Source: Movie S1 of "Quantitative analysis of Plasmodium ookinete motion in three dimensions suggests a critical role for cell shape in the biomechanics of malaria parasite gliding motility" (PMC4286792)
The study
The authors film ookinetes, the motile stage of the malaria parasite that forms in the mosquito midgut, in a plate-based gel assay. They track single cells in 3D and measure their movement, and also study cell shape and the cytoskeleton.

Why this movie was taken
It is a single-cell example from the basic description of movement in vitro. One Plasmodium berghei ookinete, constitutively expressing GFP (shown here in white/grey), is in Matrigel diluted with ookinete medium; the caption mentions no drug or mutation. It is a 3D rendering from Imaris, in a box with ruled edges. The coloured line is the computed motion path; its colours probably encode time (purple at the cell's first position, pale yellow/white at its last), but no key is given. The caption says 40×, probably the objective. The general assay used a 20× objective, one z-stack every 2 s (40 µm deep, 2.5 µm steps) for 10 min at room temperature; whether this timing applies here is not stated. No clock or readable scale.

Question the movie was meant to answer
How does a single ookinete move through a gel in three dimensions, and what path does it follow?

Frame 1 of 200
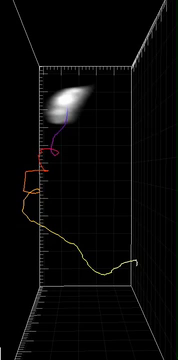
The cell is a single *Plasmodium berghei* ookinete, the motile zygote-derived stage that must leave the blood meal and cross the mosquito midgut epithelium before forming an oocyst. It has no flagellum or crawling protrusions. From other work, it glides: adhesins such as CTRP, secreted from apical micronemes, grip the surroundings, and myosin A, anchored in the inner membrane complex, drives actin and the attached adhesins rearward, pushing the cell forward. Subpellicular microtubules help maintain its elongate, polarised shape. Matrigel surrounds the parasite with something to grip on all sides, so the experiment asks what route this machinery produces in three dimensions.

GFP reports where the cell body is and its rough shape, not motor activity. Here the ookinete is at the start of its track, a compact body tapering at one end; a single frame cannot show which end leads, and axial blur probably thickens it. The precomputed path already indicates that this cell will be motile, travelling many body lengths' worth of turns or at least several body lengths overall. Its early part has loops and abrupt corners, its later part longer, gently winding runs. The loops could be projected helical turns, but reorientation, or coarse depth sampling for the corners, could also produce them.

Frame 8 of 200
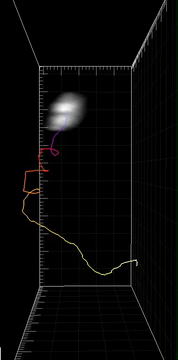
The ookinete has started to glide, advancing a small fraction of its body length along the first stretch of its path. The broad end moves forward while the tapered end draws in behind it, steadily rather than in a jump, so the broad end appears to lead. If so, that end is probably apical, where micronemes would release adhesins and the gliding motor would carry them rearward.

The tapered end shifts further than the broad end advances, so the cell's outline becomes shorter and rounder and the tip almost disappears. Microtubules and the pellicle make a real contraction of this size unlikely. More probably, the curved body is rolling or tilting as it moves, so its long axis is seen more end-on. That would suit a corkscrew motion, but one partial turn cannot separate it from a simple reorientation. Two bands of GFP travel forward together with the cell, so they probably belong to it, perhaps as two limbs of a bent body seen partly end-on, rather than to fixed sampling planes.

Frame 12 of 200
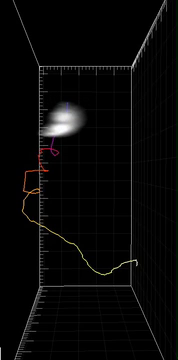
The ookinete keeps gliding steadily along its path while its front swings to one side. The rear advances by roughly a quarter of the visible body length, exposing the start of the track, and a narrow tip grows into view at the leading edge, pointing obliquely to the direction of travel. This is unlikely to be a protrusion, since the pellicle and its microtubules hold the body's shape. More probably a curved, tapered apical end that was foreshortened is rotating into profile, so the earlier idea of a broad leading end was probably an effect of viewing angle.

GFP signal now concentrates toward the front and fades at the rear, which fits the body's bulk moving forward and changing tilt rather than any change in expression. Rearward pull by the motor on a curved body could turn it while driving it forward, as in a corkscrew. Still, less than a full turn is visible, so a simple change of heading remains possible.

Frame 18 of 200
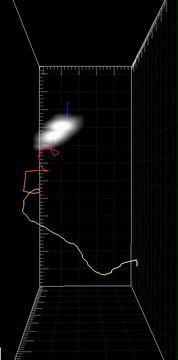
The ookinete keeps gliding at a steady pace while its body turns from a foreshortened view into a more side-on one. Front and rear both advance by roughly a fifth to a quarter of the visible body length, so the whole cell is translocating rather than stretching. The diffuse bulk at the rear narrows, and the cell resolves into a slimmer, banana-like form lying obliquely across its line of travel. The pellicle and microtubules probably keep the true shape nearly constant, with tilt or roll changing the outline; the brighter GFP likewise probably reflects orientation.

The front tip stays narrow for most of the interval and turns blunt as it stops extending sideways at the end. That fits a tapered end reaching the side limit of the rendered volume and being cut there, though rotation of the tip could also blunt it. A body held at an angle to its displacement is what a corkscrewing glide could produce, but no full turn is complete. The front now reaches the path's first small loop, while the cell's centre has yet to trace it.

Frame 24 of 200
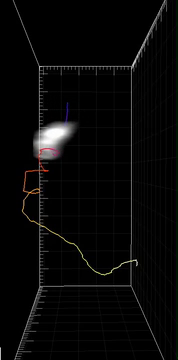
The ookinete keeps gliding, and its front is now steering onto a new heading while the rear still follows the old one. The rear tip moves forward obliquely by roughly a sixth of the visible body length. The front advances a little further but stops drifting sideways. Late in the interval a dim, broad lobe emerges there, curving back across the line of travel over the track's first small loop, so the straight oblique body becomes a bent one.

The lobe is probably the apical end rotating into view at another depth, since the pellicle resists bending and the ookinete is naturally crescent-shaped. Some real flexing against the gel is also possible, and the straight side edge might mean the rendered volume cuts off part of the cell.

The front swung one way earlier and now swings back, as a helix seen from the side would. This modestly favours a corkscrew over a single change of heading, but a full turn is still not visible.

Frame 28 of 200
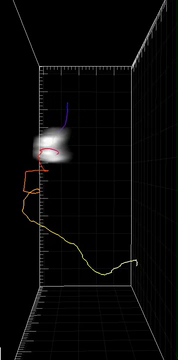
The ookinete is carrying its body around a bend: the front now heads back across the line of travel while the rear follows. The leading lobe extends sideways by about a quarter of the visible body length but advances little in the original direction, and the rear tip draws in towards the bend. The cell becomes a C, its outer side almost stationary.

GFP rises in the lobe and fades at the rear, so the lobe is probably cell body moving into the turn rather than a protrusion. The motor probably drives this crescent-shaped cell along its own curvature, with roll bringing the curve into profile; some flexing against the gel is possible. The dark gap between the two arms probably lies within the hollow of the bent body, since both bands move along with the cell, and the flat outer edge is probably clipping.

The newly exposed track bends the same way the front swung earlier. Swing and counter-swing strengthen the case for a helical turn, though a single U-turn would look similar.

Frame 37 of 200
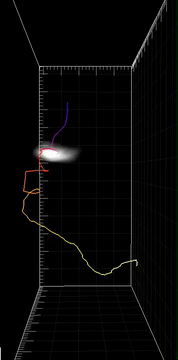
The ookinete has brought its rear through the bend, so nearly the whole cell now lies across its original line of travel. The front keeps extending sideways by roughly a fifth of the visible body length, while the rear arm steadily shortens and fades until the C becomes a slim body with a dim, tapered front. Loss at the rear matching gain at the front indicates that the parasite is gliding around the curve, not pivoting in place; its original forward progress has almost stopped.

A rigid crescent should keep its curve, so it has probably rolled until the curve is seen nearly edge-on. Alternatively, the body flexed through the bend and straightened, which would need some give in the pellicle and microtubules; occasional bending has been seen even in non-gliding ctrp mutants (PMC2742896). The outer side softens as the body leaves it but never passes its earlier limit, so clipping there remains likely.

Another swing fits a corkscrew, but a full turn is still unproven. The precomputed path doubles back just ahead, so the next heading will be informative.

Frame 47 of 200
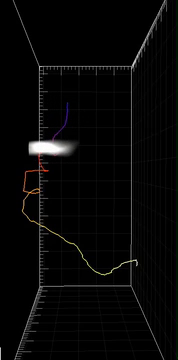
The ookinete is doubling back: having carried its body one way across its original heading, it now brings GFP-filled body out on the opposite side. It barely shifts at first, then a dim tip extends on that side, broadens and brightens, while the other end holds and then draws in slightly. The part of the track that lay in front of the cell becomes hidden behind or inside it, and the emerging end reaches further out in perspective than the body did at the last bend, so the cell is also moving toward the viewer, through depth.

A third swing, now coupled to depth, is what a curved body would produce if its motor drove it round a helical turn. An end-for-end reversal could look similar, but is less likely in a cell with a single apical end.

The new end is cut square and stays fixed while it brightens. Part of the cell therefore probably lies outside the imaged volume, which could distort its apparent length and the computed path here.

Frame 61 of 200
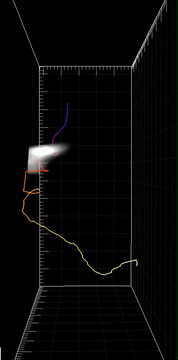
The ookinete is turning again, this time back toward its original direction of travel. From the end exposed at the last swing, a lobe grows steadily forward by over a third of the visible body length, first dim and then brighter, while the opposite tip draws in by about half as much. Gain at one end and loss at the other suggest that the new end leads and the rest of the body is following it round, with the motor driving a curved cell along its own arc rather than pivoting it in place.

Having swung one way, back, and across again, the cell has completed roughly one side-to-side cycle while progressing forward. With the earlier movement through depth, this favours a corkscrew, though its handedness and regularity cannot be judged.

The lobe shares the same straight, fixed side edge, strengthening the case for clipping. The missing part of the cell would bias its computed centre, so the square corners just ahead on the path may be partly artificial.

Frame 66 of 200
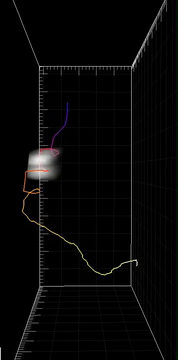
The ookinete is taking its front through another bend. The leading lobe, which had been heading forward, now widens quickly back across the line of travel, towards the side where the rear still trails, while gaining only a little forward ground. Over the same interval the rear tip draws in by about a quarter of the visible body length and uncovers the track's first small loop, so the whole cell is following its front round rather than swinging on a fixed rear.

The bright GFP core dims as the lobe fills, probably because the bulk of the body is moving into the bend and tilting. The cell again looks like a folded C, much as it did at its first bend but further along. A repeat of the same bend after net advance is what a curved, motor-driven body would do on a helix, and weakens the idea of one-off reorientations. The straight side edge persists, so probable clipping still obscures the outer part of the turn.

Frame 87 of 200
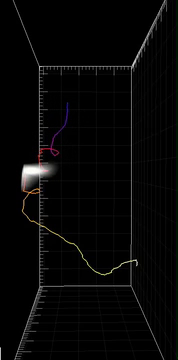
The ookinete has gone through the same series of turns a second time, further along its route. The leading lobe first runs back across the line of travel while the rear arm dims and is absorbed, leaving a slim crosswise body. That body then brightens and shows at the opposite, flat-edged end, covering the crosswise stretch of track in front of it, so it is moving toward the viewer. Its outline hardly changes for a while; then a lobe grows forward from that end as the other end draws in by over a quarter of the body's length.

C, crosswise bar, doubling back and forward lobe now recur in the same order, advanced by roughly half a visible body length. Random reorientation is an unlikely cause, so a corkscrew is now the best reading: probably a curved body with a steady motor, rolling as it advances. In other work most wild-type ookinetes glide helically in Matrigel (PMC3402405). The apparent pause is probably motion through depth or beyond the clipped edge, rather than a stalled motor. Clipping still makes the radius and the square path corners unreliable.

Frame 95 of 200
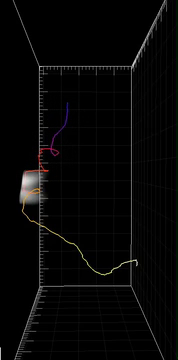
The ookinete is carrying its body out of the crosswise position and realigning along its overall direction of travel. The leading lobe extends forward by roughly a third of the visible body length, while the trailing end opposite it draws in and fades, uncovering the crosswise stretch of track. The bright GFP core dims as the lobe fills, so the bulk of the body is probably gliding round the bend after its front. Toward the end the lobe slows, and its tip begins to broaden faintly to the side, which may be the start of another bend back.

This continues the second repeat of the turning sequence, as expected if a steady motor is driving a curved cell around a corkscrew. The body now looks like a broad block with two dim bands that move along with it, probably two limbs of a bent cell tilted in depth and cut at the flat edge, not a swollen cell. In this strong perspective, some of what I called crosswise movement in earlier notes may really be movement through depth.

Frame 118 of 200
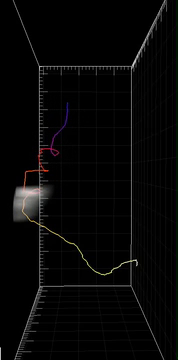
The ookinete has made its third pass through the same series of turns, again further along the gel. Its front first sweeps quickly across the line of travel while the rear arm fades, leaving a crosswise body. Forward progress then stops and the body slips slightly backward, while a dimmer part emerges beyond the flat-edged end, cut further out in perspective and so nearer the viewer. The motor is therefore probably still driving the cell through depth. Finally a lobe grows forward from that end, gaining a little over a body width, as the opposite end draws in.

The folded C has now recurred near frames 28, 66 and 97, with the turns in the same order. That regularity strengthens the corkscrew reading and suggests a consistent turning sense, as expected if fixed curvature and a polarised motor set the route. The flat edge has moved outward at each doubling back, so the corkscrew is also probably carrying the cell toward the viewer. Obstacles in the gel would be unlikely to repeat so evenly. The small loop on the path here probably records this turn, but clipping at the flat edge still distorts its size, and absolute handedness remains unclear.

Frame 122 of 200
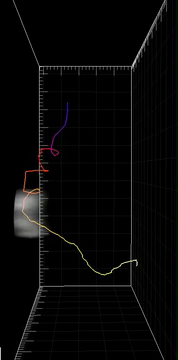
The ookinete is swinging out of its crosswise position and realigning with its overall direction of travel, the same step that followed its two earlier turns. The leading lobe gains forward ground quickly, then slows, adding about a third of the current visible body length in all. Meanwhile the trailing arm opposite the flat edge dims and partly withdraws, and the bright GFP core at the rear fades as the lobe fills. This fits the bulk of the body following its front around the bend. The rear edge advances far less than the front, so the outline lengthens; the body is probably coming into profile rather than stretching, given its stiff pellicle.

By the end, the lobe broadens faintly away from the flat edge, as at the start of earlier bends. The slowing is therefore probably a change of heading, not a weaker motor. However, the path ahead leaves obliquely in a long run without obvious tight loops, so this turn will test whether the corkscrew continues or opens out.

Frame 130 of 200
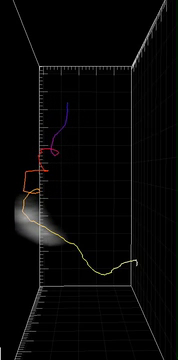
The ookinete is taking its front into another bend, but this time on a wider, forward-slanting course rather than folding back across its route. The leading lobe extends steadily and obliquely away from the flat edge by roughly two fifths of the visible body length, along the start of the long oblique run, and still gains a little forward ground. The rear dims and draws in slightly, and the outer corner by the flat edge slopes away as the body follows its front.

At the earlier bends the cell folded into a C; here it forms an open crescent. The turning sense looks the same, so the motor and body curvature are probably unchanged, while the helix is opening out or its axis is tilting. Why is unclear: a changed rate of roll, or a local difference in gel grip, are both guesses. Part of the cell is now leaving the clipped edge, so the computed path ahead should be more trustworthy than the square corners behind.

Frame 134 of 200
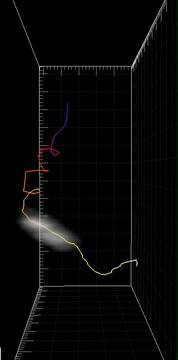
The ookinete is leaving its bend and gliding along its new oblique course, with the rear now falling into line behind the front. The front advances steadily by about a fifth of the visible body length while the rear arm fades and draws in at least as far, so the open crescent becomes a slim, nearly straight body lying along its path. With a stiff pellicle, the curve has probably rolled nearly edge-on, though some straightening after the bend is possible.

The rear's flat edge gives way to a soft, tapered tip as the cell moves away from that boundary. This strongly supports clipping, and means the broad, blocky outlines in earlier turns were probably partly cut-off views of this slender cell.

Its axis now nearly matches its direction of travel, rather than lying across it, which fits a more open helix, or a part of the turn seen side-on. The front has reached the path's next forward bend, a test of whether the winding continues.

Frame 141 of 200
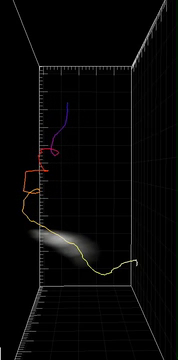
The ookinete glides on along its oblique course and begins the next forward bend, so the winding continues, though more openly than before. Front and rear each advance by roughly a quarter to a third of the visible body length, with no pause, so the motor is probably still driving the whole cell. The front broadens and dims as it starts to curve forward, while the rear narrows to a fine tip and the brightest GFP stays in the rear half and middle. The front is probably tilting into another depth, where coarse sampling smears it, rather than swelling.

The rear does not simply retrace the path of the cell's centre: it slides off to the inner side, leaving the body more crosswise again. The close alignment of body and travel I noted last time was therefore brief, perhaps one phase of a turn. A curved body rolling as it advances would do this, although a gentle steering change in the gel is not excluded.

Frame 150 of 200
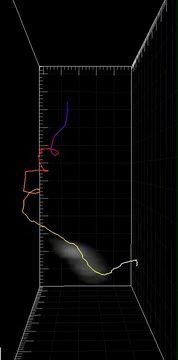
The ookinete keeps gliding round its forward bend, with front and rear now on different headings. The rear slides mainly sideways by over a third of the visible body length, its fine tip becoming short and blunt, while the front advances by a similar amount, mostly forward. The body's long axis therefore swings toward the overall direction of travel without a pause, as expected if the motor is driving a curved cell along an arc.

GFP dims along most of the cell, most strongly in the former bright core, so the signal evens out and resolves into two offset bands. The bands move with the body and are probably its two halves lying at different tilts. The front itself does not brighten, so bleaching or a change in depth could contribute to the dimming and it cannot by itself show bulk moving forward.

The cell is now clear of the flat edge, so this wider turn is probably real. It resembles the earlier realignments, but without a folded C, so a stretched corkscrew and gentle steering both remain possible. The front has reached the path's lowest bend, where the track turns sharply sideways and back.

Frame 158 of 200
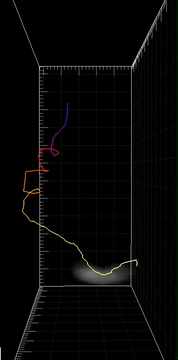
The ookinete glides through the lowest bend of its path and swings crosswise again, now curving the opposite way to its last turn. The front runs sideways by roughly two fifths of the visible body length and stops gaining forward ground, while the rear swings forward and in behind it by over half, without a pause. The rear stays on the same side of the centre's track as before, but because the bend has reversed, it now swings round the outside of the turn rather than cutting inside it.

The two offset GFP bands merge into one smooth, shallow crescent whose hollow side faces the inside of the bend. The body has probably levelled out, so that its fixed curvature now shows in profile. That supports a motor driving a curved cell along its own arc, although the swing of the rear shows that the body does not simply follow its front in single file.

Alternating bends fit a stretched corkscrew seen from the side, but the path next climbs back against its overall heading, so a real change of course is equally possible. The front is nearing another box edge, where clipping could return.

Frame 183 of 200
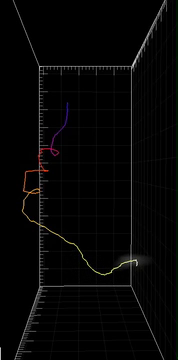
The ookinete keeps gliding out of its lowest bend on a crosswise, slightly backward course, then probably starts to leave the imaged volume. At first its front advances and the crescent straightens into two offset GFP bands, much as when it was tilted before. The front then stops at an unchanging limit while the rear keeps following along the path, by over half the earlier body length in all, until only a short, faint remnant is left.

An end-on turn would also shorten the cell but should stack up its GFP rather than dim it, and bleaching would not remove the rear first: GFP had been fading gradually, but now drops about fivefold within some 15 frames. So the motor is probably still pushing the body forward, out of view. The front extends past the box edge I flagged last time, so that line is the far corner seen in perspective. A limit that holds still while body feeds toward it suggests that the cell leaves through the side opposite the earlier flat edge, though an exit through depth is also possible.

Whether this bend belongs to a stretched corkscrew or a real course change therefore stays unresolved.

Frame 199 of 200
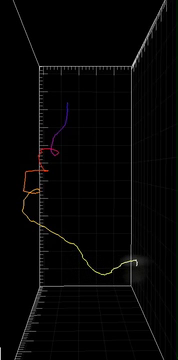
The ookinete is still gliding, and its front is turning out of the crosswise run to head forward along its overall course. The crosswise remnant first draws in a little at its trailing end and then holds its place. In about the last ten frames a faint, broad lobe emerges beside it and grows steadily forward, by roughly half that remnant's length, drifting slightly back under the body late on. The remnant dims a little as the lobe extends, so body is probably feeding round the bend and the motor is still working.

The path's final hook matches this turn, so it probably records real movement, and the cell has not simply left the volume. GFP stays very faint, so much of the cell probably still lies at or beyond the volume's limit.

A forward lobe after a crosswise phase echoes the earlier turns, which supports continued winding over a lasting change of course. Overall, this cell's path is best read as a corkscrew, tight for about three turns and then looser; its handedness, and why it loosened, remain unresolved.

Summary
This *Plasmodium berghei* ookinete glides through Matrigel with no sign of cilia or crawling protrusions. From other work, secreted adhesins grip the surroundings and a myosin A–actin motor carries them rearward; slightly slanted microtubules are thought to add a weaker rotational force, which together with the crescent shape gives a helical path (PMC2742896). GFP shows only where the cell body is.

With no clock, times are frame numbers. The cell advanced steadily from frame 1, then made its first swing, folding into a C by frame 28. By frame 47 it was doubling back, and by frame 61 it was heading forward again. The same sequence recurred further along, with a second C at frame 66 and a crosswise body at about 80, then a third C near 97 and a third pass to about 118. From about 122 to 134 it realigned and left on a wider, oblique course. It rounded its lowest bend near 158, then from about 170 its front stopped at a fixed limit while its rear followed, probably as it left the imaged volume. A faint lobe was still turning forward at 199. Apparent pauses were probably motion through depth or beyond the clipped edge. GFP also dimmed gradually through the movie, so late brightness changes are weak evidence for tilt.

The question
The ookinete moves by continuous forward gliding along a winding path, best read as a corkscrew: roughly three tight turns, then a looser, wavy course. In other work 84% of motile wild-type ookinetes glided helically in Matrigel (PMC3402405). The movie answers the question partly. Sustained translocation is clear from frames 1, 28, 87, 134 and 199. The corkscrew rests on the turning sequence repeating in the same order (28–61, 66–95 and about 97–122). Motion through depth is supported near 44, 73 and 108, when the body covers track that lay in front of it and its cut edge steps outward in perspective; the tight turns therefore also carried the cell toward the viewer. A single fixed view cannot establish handedness, radius or pitch. Clipping is very likely along the flat edge and makes the square path corners unreliable, and after 134 a stretched helix and ordinary steering cannot be separated.

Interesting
The corkscrew loosens at about 122–134. Roll rate, gel grip or body curvature may have changed. The tight turns also lie beside the flat, clipped edge, so a nearby surface could have shaped them, or clipping exaggerated them. I am fairly sure the path opens, but unsure why. Deeper stacks with beads marking the gel and plate surfaces would test this.

The body often lies across its course. Its rear cuts inside the forward bend (141–150) but stays on the same side of the centre's track through the lowest bend (153–158), where that side is the outside, so the body does not simply follow its front in single file. At 158 the crescent's hollow side faces the inside of the bend. Fixed curvature may therefore set the turning; I am moderately confident. Elsewhere, mutants lacking the pellicle protein IMC1h lose the crescent and glide straight (PMC3402405), but they also lose rigidity and speed. Comparing path radius with body curvature cell by cell would separate these effects.

The cell seems to straighten between bends (28–37, 134). Rolling of a rigid crescent is likelier than flexing, since a companion electron-microscopy model of a wild-type ookinete is strongly bent and looks very different as it rotates, but confidence is low because bending has been reported even in non-gliding ctrp mutants (PMC2742896). Fast, finely sampled light-sheet imaging with apical and microtubule markers would separate them and confirm which end leads.

